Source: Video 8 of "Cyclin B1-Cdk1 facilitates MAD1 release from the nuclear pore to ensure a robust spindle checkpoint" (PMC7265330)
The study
The authors work with human RPE1 (retinal pigment epithelial) cells with fluorescent tags on endogenous proteins, and ask what the binding between cyclin B1 and MAD1 does as cells enter mitosis. MAD2, the partner of MAD1, is followed at nuclear pores and kinetochores.

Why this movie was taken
It shows a parental cell with normal MAD1 that also expresses POM121-GBP-mTurquoise2, a nuclear pore protein fused to a GFP-binding nanobody, designed to tether cyclin B1-Venus to nuclear pores. It is the control for a MAD1 mutant carrying the same construct. Panels, left to right: cyclin B1-Venus (called YFP in the caption), Ruby-MAD2, RFP670-MIS12 (kinetochore marker), and a merge of MAD2 (green) and MIS12 (red). POM121 itself is not shown. Projected spinning-disk confocal Z-stacks, one every 2 min; the printed clock runs from 00:00:00 to 01:05:58 (h:min:s). Scale bar 10 µm. The caption names no drug; whether any was added is unsure.

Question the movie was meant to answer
With this construct present, where are cyclin B1 and MAD2 as the cell goes through mitosis, and when does MAD2 localisation change relative to nuclear envelope breakdown and the kinetochores?

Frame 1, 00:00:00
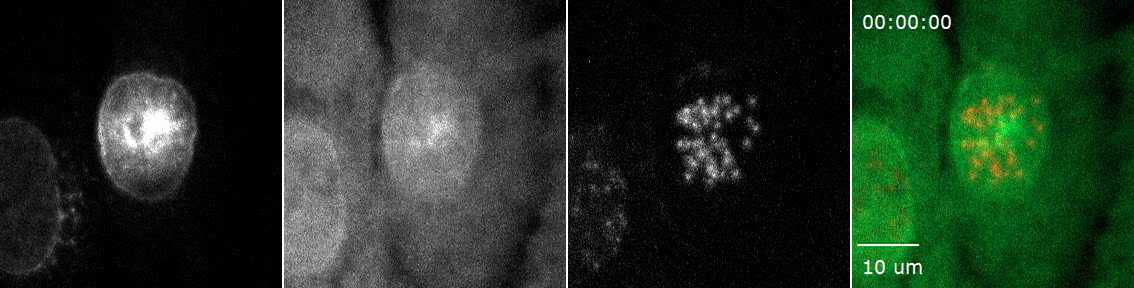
These RPE1 cells carry tagged cyclin B1, the Cdk1 activator that drives mitotic entry, MAD2, and the kinetochore protein MIS12. In interphase, MAD1 normally holds MAD2 at nuclear pores. As mitosis begins, MAD1 leaves the pores, and MAD1-MAD2 builds on unattached kinetochores, where it generates the checkpoint signal that restrains APC/C and so protects cyclin B1 from destruction. Cyclin B1 binds MAD1, and the study asks whether this binding helps release MAD1 from pores in time. The POM121 nanobody should hold cyclin B1-Venus at pores; this cell, with normal MAD1, is the control.

The central cell is probably in late prophase with its nucleus still sealed: cyclin B1 fills the nucleus and lines the rim, consistent with tethering, while the cytoplasm is nearly empty. An intense internal accumulation occupies the gap between two groups of kinetochores. It may be an infolded envelope carrying tethered cyclin B1, or nucleoplasm between the condensing chromosomes; a spindle is unlikely inside a closed nucleus. MIS12 marks discrete, clustered kinetochores. MAD2 is mostly diffuse, slightly enriched in the nucleus, without a strong rim or clear kinetochore foci; its faint central patch matches the cyclin B1 mass and could include Venus bleed-through. The neighbour looks like interphase, with weak cyclin B1 at its rim and in puncta beside the nucleus.

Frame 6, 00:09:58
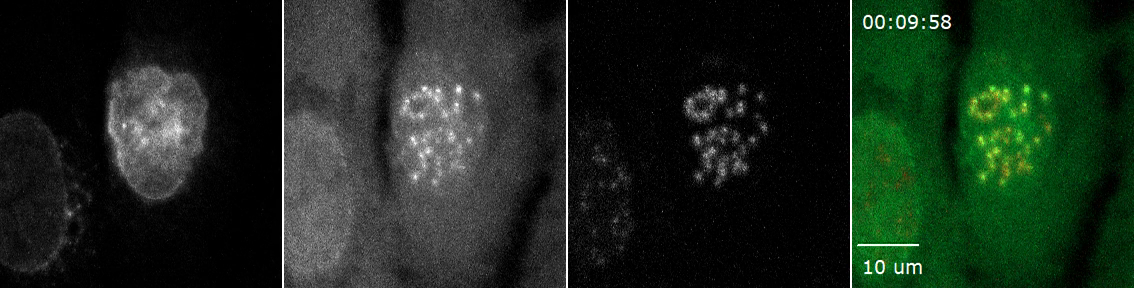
The cell begins loading its checkpoint machinery onto kinetochores while its nucleus still looks enclosed. MAD2 appears as faint foci at about 4 min and strengthens with each frame, until most MIS12-marked kinetochores carry it, some more than others, including a ring-shaped cluster. This is consistent with MAD1 having left the pores in time to bring MAD2 to unattached kinetochores, though MAD1 is not imaged and no clear MAD2 pore rim was present to watch disappear.

Cyclin B1 still outlines the nucleus through 7:58, as tethering would predict. The outline then becomes lobed and uneven, and by 9:58 a little cyclin B1 appears just outside the nucleus while MAD2's diffuse nuclear excess becomes less distinct. The envelope is therefore probably starting to break down, with microtubules perhaps denting it. MAD2 recruitment thus began before visible breakdown.

The internal cyclin B1 mass shrinks frame by frame and has broken up by 9:58. Redistribution through the nucleus or unfolding of an envelope invagination could each explain this, with some bleaching added; the matching MAD2 patch fades with it, as bleed-through would.

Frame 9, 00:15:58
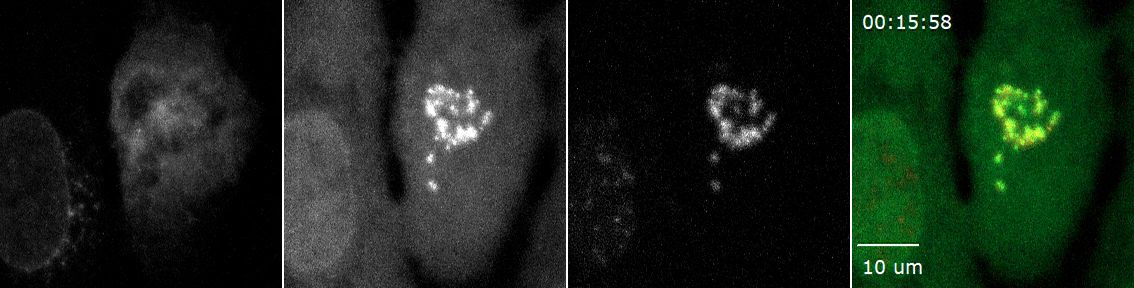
The nuclear envelope now breaks down and the cell enters prometaphase. Cyclin B1 was still nuclear at 9:58. By 11:58 its rim is fragmentary and it is leaking into the cytoplasm, reaching much of the cell by 15:58. MAD2 therefore reached kinetochores about 6 min before the nucleus lost its barrier. Cyclin B1's dimming is probably mostly dilution, although bleaching may contribute.

MAD2 strengthens on nearly all MIS12-marked kinetochores, while its nuclear excess disappears. This fits breakdown freeing more MAD1-MAD2 to bind unattached sites and keep APC/C inhibited.

The kinetochores gather into a compact ring by 13:58, leaving two MAD2-positive foci outside; one approaches by 15:58. Microtubules are probably capturing them. Cyclin B1 persists inside the ring, perhaps on the young spindle, while the surrounding dark gaps are probably chromosome arms that exclude it. Some of the mottled signal may be cyclin B1 still tethered to POM121, which normally disperses into the ER.

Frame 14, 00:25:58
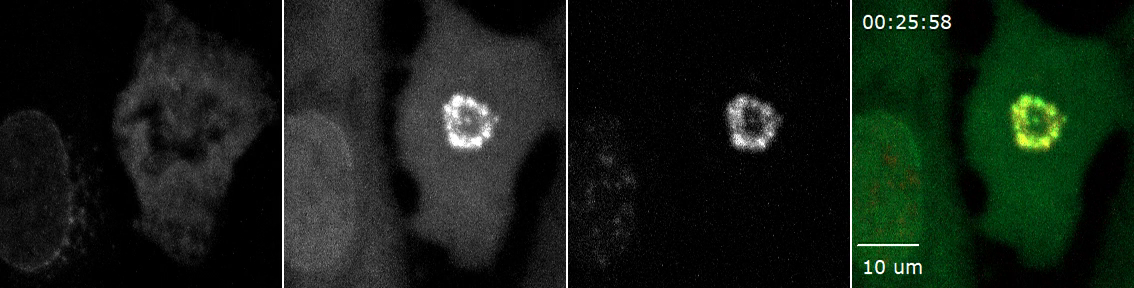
The cell finishes gathering its chromosomes but stays in prometaphase with the checkpoint at full strength. The two outlying kinetochores join the main group, the nearer by 17:58 and the farther by 21:58, probably captured by microtubules and hauled poleward. The MIS12 ring then tightens without becoming a metaphase plate.

MAD2 on the kinetochores climbs to its highest level, about three times the nearby cytoplasm, from 22 to 26 min, so most kinetochores probably still lack stable attachment. Cyclin B1 accordingly persists throughout the cell: it dims only gradually, much as the interphase neighbour does, so bleaching is likely the main cause, rather than the sharp fall APC/C activation would bring.

A few MAD2 foci sit inside the ring. The brightest coincides with a weak MIS12 spot, so it is probably a kinetochore within the ring rather than a spindle pole. The ring may be a young bipolar spindle seen nearly end-on, or kinetochores around poles that have not yet separated; projected stacks cannot decide. Cyclin B1's central patch fades, while the dark gaps around the ring fit chromosome arms pointing outward. No clear cyclin B1 foci mark the kinetochores.

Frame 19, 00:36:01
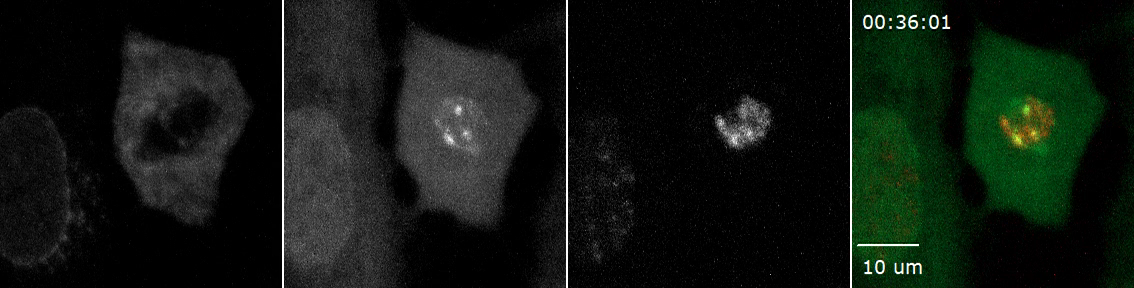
The kinetochores are now attaching to microtubules and shutting off their checkpoint signal one by one. MAD2 stays strong around the ring at 28:01, weakens unevenly by 30:01, becomes patchy by 32:01, and by 36:01 is down to about three bright foci plus faint residual signal. MIS12 persists, so the kinetochores remain in place while MAD2 leaves, probably as stable attachment stops its recruitment and dynein strips MAD1-MAD2 toward the poles. The three bright foci coincide with MIS12, which marks them as late-attaching kinetochores rather than poles.

The MIS12 ring loses its open centre between 30:01 and 34:01, as kinetochores probably move within a spindle that is end-on or tilted. This progress weakens the unseparated-poles alternative.

Cyclin B1 in the cytoplasm hardly changes, so the few remaining signals may still be enough to restrain APC/C. Its dark exclusion zone consolidates as the chromosomes probably compact around the spindle. Inside that zone a small cyclin B1 spot with neither MAD2 nor MIS12 stands out at 36:01; it could be a spindle pole, where cyclin B1 is known to concentrate (PMC6446853). The cell draws in its edges, consistent with late rounding.

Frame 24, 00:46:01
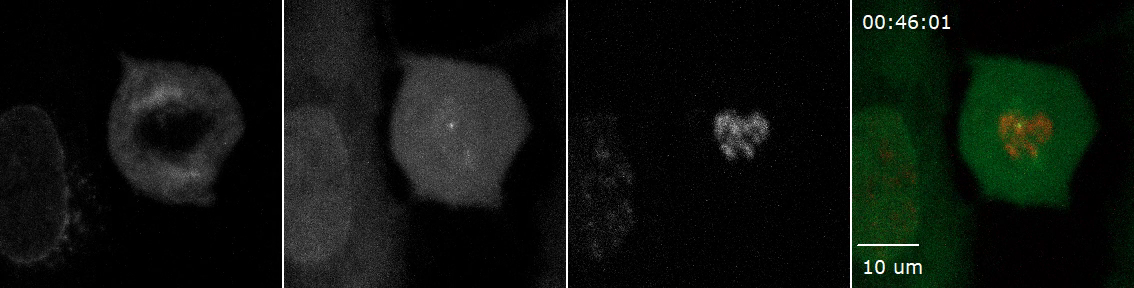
The cell nearly satisfies its spindle checkpoint but does not enter anaphase. MAD2's several kinetochore foci fade by 38:02, and by 40:01 one bright focus dominates at the edge of the MIS12 cluster. At 42:01 this edge focus is still there, dimmer, when a second lights up deeper inside. The edge focus is almost gone by 44:01, while the inner one holds its place, on MIS12, through 46:01 in the notch of the now heart-shaped cluster. These are therefore probably two kinetochores: one completes attachment as another loses or still lacks it. A fainter focus appears below the cluster at 46:01.

Diffuse MAD2 patches lie on opposite sides of the cluster at 40:01, then fade. They may be MAD2 carried poleward along the spindle. Faint cyclin B1 puncta without MAD2 also lie toward opposite edges of the exclusion zone at 40:01, about 5 µm apart; they may be the poles. Both favour a tilted bipolar spindle over an end-on one.

Cyclin B1 in the cytoplasm holds steady, and MIS12 has not split into two separating groups. In other cells, even one unattached kinetochore can delay APC/C activation. Cyclin B1's brighter zones beside the chromosomes become more marked and could include protein tethered to POM121 in ER membranes around the spindle. The cell continues rounding, its outline shrinking by almost a fifth over these 10 min.

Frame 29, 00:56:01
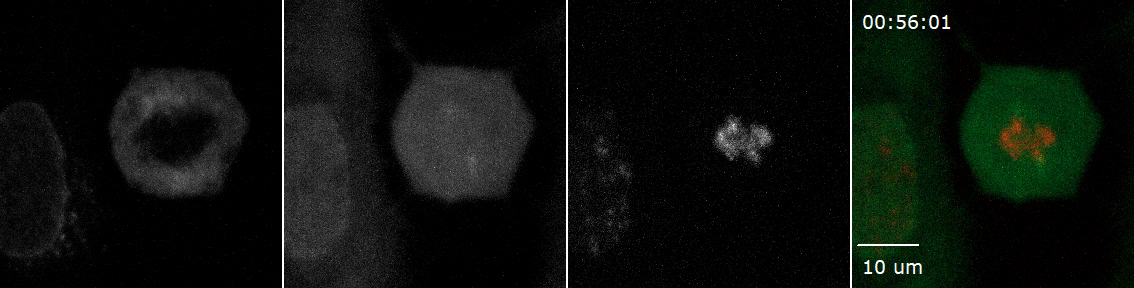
The last kinetochores appear to lose their checkpoint signal, bringing the cell close to checkpoint satisfaction. The MAD2 focus in the notch dims but is still present at 50:01, and by 52:02 only haze remains. A second focus, at the opposite edge of the MIS12 cluster, is clear at 48:01, fluctuates, and is compact at 52:02 to 54:01. At 54:01 it has a tail pointing away from the chromosomes, and by 56:01 only a faint streak remains. The focus overlaps an outlying MIS12 spot at 50:01 and 52:02, so it is probably a late kinetochore gaining attachment while dynein carries MAD1-MAD2 toward a nearby pole.

The MIS12 cluster meanwhile flattens across the line joining the two hazy MAD2 areas, supporting a tilted bipolar spindle with a forming metaphase plate. The kinetochores have not separated into two groups.

Cyclin B1 remains in the cytoplasm, only about 6% dimmer by 56:01, although the brighter zones beside the chromosomes fade more. The neighbour's rim barely changes, so a little destruction or redistribution may be starting. Substantial degradation is not yet evident; it normally lags the loss of the last MAD2 signal because existing APC/C inhibitors must first be dismantled.

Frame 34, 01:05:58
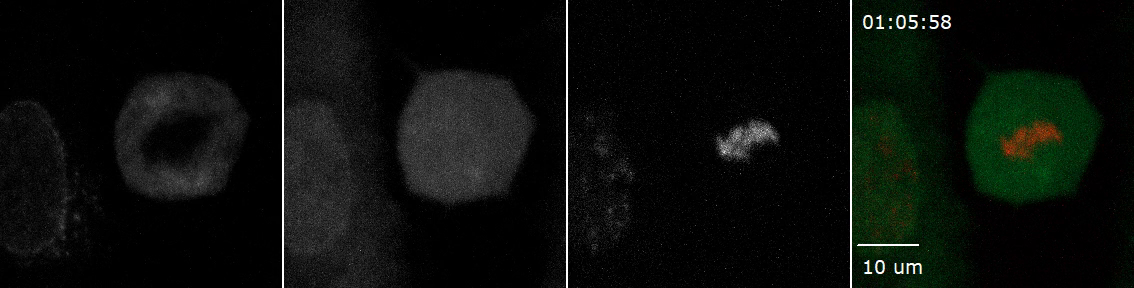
The cell reaches a metaphase-like state with its checkpoint signal almost gone, but the movie ends before anaphase. The MIS12 cluster stays lobed until about 1:02, then narrows into an oblique, slightly curved band by 1:05:58. The last chromosomes are probably aligning, and the tilted spindle may also be turning its plate edge-on. The kinetochores form one band, not two separating groups, so sister separation is not visible.

MAD2 is now essentially diffuse: the faint streak fades, and only a weak patch away from the plate remains at the end, perhaps near a pole. This supports attachment of nearly all kinetochores.

Cyclin B1 in the cytoplasm falls by about a fifth over these 10 min, fastest at the end, while the neighbour's nuclear rim loses only about 6%. The neighbour can make new cyclin B1 and so is an imperfect bleaching control, but APC/C-driven destruction has probably begun, as expected once MAD2 leaves the kinetochores. Plenty of cyclin B1 remains.

Overall, despite the POM121 construct, MAD2 loaded onto kinetochores before envelope breakdown and later left them; judging the tether's effect requires the MAD1 mutant.

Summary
Cyclin B1-Cdk1 drives mitotic entry. MAD1-MAD2 on unattached kinetochores then restrains APC/C, protecting cyclin B1 until chromosomes attach. At 0:00 this RPE1 cell holds cyclin B1 inside its sealed nucleus and along the rim, while MAD2 is mostly diffuse. MAD2 foci appear on MIS12-marked kinetochores at about 4 min and strengthen through 10 min, while the nucleus still holds most cyclin B1. The envelope opens at about 10–12 min, and cyclin B1 spreads through the cell by 16 min. MAD2 covers nearly all kinetochores as they form a ring, and two outliers join by 22 min, probably hauled by microtubules. Kinetochore MAD2 is highest at 22–26 min. From about 30 min it leaves unevenly, falling to a few foci by 36 min. Separate late kinetochores then hold it in turn, and only a faint streak remains by 56 min, consistent with progressive attachment. The cell rounds, and its kinetochores form a metaphase-like band by 1:05:58. Cytoplasmic cyclin B1 is steady from about 24 to 50 min, then falls by roughly a quarter by the end, probably early destruction. Anaphase is not seen.

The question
The movie answers this partly. Cyclin B1 is nuclear and rim-enriched before breakdown (0:00 to about 8 min), cytoplasmic by 15:58, excluded from patches around the kinetochores from about 14 min, and largely excluded from the whole chromosome region from 36:01. MAD2 reaches kinetochores from about 4 min, roughly 6–8 min before the envelope visibly fails, peaks in prometaphase (22–26 min), and is nearly gone by 56–66 min. So in this control the construct does not prevent early kinetochore loading. MAD2's departure from pores is not shown: the cell has no clear MAD2 rim even at 0:00, whereas untethered parental cells in the study's other movies (Videos 1 and 6) do show one, and MAD1 and POM121 are not imaged. The cyclin B1 rim suggests tethering but does not prove it. In the companion MAD1-mutant cell with the same construct (Video 9), MAD2 also marks kinetochores faintly before cyclin B1 leaks out at about 22 min, rising more slowly and with a rim-like MAD2 signal that may include Venus bleed-through. Another group's account of this study says that losing the MAD1–cyclin B1 interaction delays kinetochore MAD1 until, or just before, envelope breakdown (PMC7298293). Single cells cannot measure the construct's effect; many cells of each kind are needed.

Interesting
1. The cell spends about 54 min after envelope breakdown without anaphase. This is close to the roughly 50 min reported for whole RPE1 mitosis (PMC12316910), so any delay may be modest. An untethered parental cell from the same study (Video 1) also keeps MAD2 foci for more than 40 min, so the construct need not be responsible; light damage or an unstated drug remain possible. The duration is clear; the cause is unknown. Time many cells with and without the nanobody, under lower light, and with an MPS1 inhibitor to test checkpoint dependence.

2. Cyclin B1 shows no clear kinetochore foci and avoids much of the chromosome and probable spindle region, with brighter zones alongside (46:01). In the untethered parental cell (Video 1) it clearly labels poles, kinetochores and chromosomes, as also reported elsewhere (PMC6446853). Here only faint puncta at the edges of the exclusion zone (36–42 min) might be poles. POM121 in mitotic ER may divert cyclin B1 from its usual sites. Confidence is moderate: the contrast is strong but rests on few cells. Image mTurquoise2, an ER marker and tubulin, using a nanobody that cannot bind Venus as control.

3. The interphase neighbour keeps cyclin B1 puncta beside its nucleus throughout, though they dim. They could be POM121-rich membranes, such as annulate lamellae, or Golgi-associated protein. The puncta are clear; their identity is a guess. Co-image mTurquoise2 with other nucleoporins and a Golgi marker.

